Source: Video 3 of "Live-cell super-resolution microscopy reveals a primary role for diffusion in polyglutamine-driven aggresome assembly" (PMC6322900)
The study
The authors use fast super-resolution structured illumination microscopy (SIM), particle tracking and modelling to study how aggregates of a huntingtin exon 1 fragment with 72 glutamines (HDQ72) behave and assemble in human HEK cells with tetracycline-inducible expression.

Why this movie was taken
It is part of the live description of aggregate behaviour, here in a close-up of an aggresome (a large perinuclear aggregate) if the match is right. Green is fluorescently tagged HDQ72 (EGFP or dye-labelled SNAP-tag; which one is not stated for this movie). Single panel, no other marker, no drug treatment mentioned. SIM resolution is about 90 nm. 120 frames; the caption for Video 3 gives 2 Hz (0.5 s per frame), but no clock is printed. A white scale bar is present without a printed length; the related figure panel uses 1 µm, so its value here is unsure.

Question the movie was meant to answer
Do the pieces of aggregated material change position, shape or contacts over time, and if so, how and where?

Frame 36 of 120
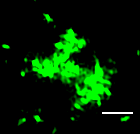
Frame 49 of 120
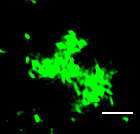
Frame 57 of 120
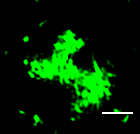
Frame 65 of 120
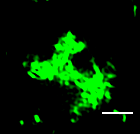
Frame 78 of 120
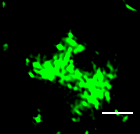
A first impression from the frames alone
A small aggregate closes on the left lobe in a few seconds, then stays beside it for over half a minute without merging. Seen: a compact satellite lies off the left lobe in frame 36, is a closer rod in 38, lies along the margin by 41-45, and a rod keeps that place until frame 120. The sampled positions form a plausible continuous inward path of about a quarter of a scale bar, so this is stronger docking evidence than the notes allowed. A narrow gap nevertheless persists, crossed only at times by a thin bridge. Inference: the piece was caught by an arrested, gapped attachment rather than by coalescence. This could be one elementary assembly step, if fibrils, a flanking-domain fringe or another protein hold it at a short standoff. It conflicts with a flat 'no capture' reading, but identity between frames is not proven.

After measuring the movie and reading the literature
Small protein clump loosely meets a larger one
In one event in one living cell, a small clump of huntingtin fragment moves about a quarter of a micrometre up to a larger clump and is lost against it for a moment; a rod then stays there for about 39 seconds, first joined more closely and later drawing slightly away, rather than keeping one fixed gap.

This is one event in one aggresome, and two needed tests cannot be run: identity through frames 39-41 and contact in depth. Both need unclipped, volumetric data.

Aggresomes are thought to grow as small polyglutamine clusters reach and stick to them. The first reader saw one such arrival and read it as an arrested attachment with a lasting narrow gap. The arrival holds up; the constant gap does not.

The field is that of Fig. 2D, so the bar is 1 µm and the movie is Video 3. A small cluster hovers for about six seconds some 0.3 µm from the left lobe. From frame 36 it moves in; the net shift to the rod of frame 42 is about 0.23 µm. Among 55 tracks it is the only short, clean arrival. In frames 39-41, however, it cannot be followed: it joins the lobe, almost vanishes, and reappears as a spur and then a rod. That the piece is the same is likely but unproven.

A rod then occupies the place until frame 120. The gap is near 70 nm at first, below the stated resolution; it is mostly filled in frames 52-75; it then widens to about 160 nm while the rod shrinks and dims. This order holds for every line and threshold tried, although the widths do not, and along one line a small gap stays open throughout. A neighbouring satellite shows no widening, which argues against a pure display effect. Slow tilt or refocusing remains possible.

The rod is confined over one to five seconds. Yet it does not follow the slow rightward drift that the lobe, the neighbouring satellite and even an isolated aggregate share. A test of frame-to-frame co-motion was uninformative, since the small control objects failed it too. I favour a loose, reversible contact, perhaps with the surrounding cytoplasm holding the rod. Cause is untested: no marker shows fibrils, flanking domains or a spacer, and the varying gap lends no support to a fixed standoff. Fusion followed by another fragment appearing is the main rival.

No other movie can test a repeat: Video 1's aggresome edge is blurred, Video 2 has only cytosolic clusters, and Videos 4 and 5 are static.

The paper already reports fusion, fragmentation, mobile edge clusters and unconnected peripheral fragments, and calls diffusive expansion irreversible. It does not plot this event. Collisional growth of huntingtin inclusions is also described in yeast. What is left is one modest instance of a known kind.

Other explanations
1. The satellite merged or left the plane at frame 40 and another fragment appeared at 41-42 (about 25%). For: signal 2 at frame 40, spur fused to the lobe at 41. Against: matching place and brightness on both sides. Not excludable in a single plane.
2. Rod and lobe are one branched object joined outside the plane, and focus or tilt opens and closes the gap (about 15%). For: 3D SIM shows branched protrusions; rod dims as the gap widens; slow rho 0.45 with total brightness. Against: upper satellite gap unchanged; rod lags the drift.
3. SIM reconstruction or display artefact (about 5%). For: clipped display, gap near 90 nm, streak in frame 43. Against: a rod at one place over 79 frames, no ring around the isolated aggregate.
Also open, and compatible with the main reading: the rod is held by cytoskeleton, an organelle or crowding and only lies beside the lobe. For: it does not follow the drift, and the satellite was confined before arrival. No marker to test it.

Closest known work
PMC6322900 (source, opened): nearest; same movie, general fusion, fragmentation and mobile peripheral clusters. Left as new: only a frame-by-frame description of one margin encounter. PMC8368079 (opened at passages): mHtt inclusions in yeast grow by random collision and coalescence; same collisional growth, different organism and a phase-separated inclusion; no reversible contact at the 100 nm scale in the passages read. PMC4785097 (opened at passages): STED of Htt exon 1 fibrils beside inclusion bodies; no docking dynamics in the passages read. PMC8266869 (not opened, search abstract only): in vitro cryo-ET of mHTT exon 1 filaments.

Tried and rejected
Fixed standoff distance: not supported; the closing and widening keeps its order in 9 of 9 line and threshold settings, though one line keeps a 2.0 px gap in the middle stage. Frame-to-frame co-motion as a test of attachment: dropped. The rod gave rho 0.04 and 0.11, but small-object controls fail too (isolated aggregate 0.12 and 0.13, upper satellite 0.23 and 0.00), so it decides nothing; only slow drift is informative. Ringing: not seen. Frame-to-frame brightness as cause of the bridge: rejected (rho 0.03); slow focus change not excluded. Docking in Video 1: margin unreadable. Main movie as a crop of Video 1: correlation about 0.5 at inconsistent places, no match. Lobe registration stopped on an error in a check and co-motion gave NaN; repeated in checks.

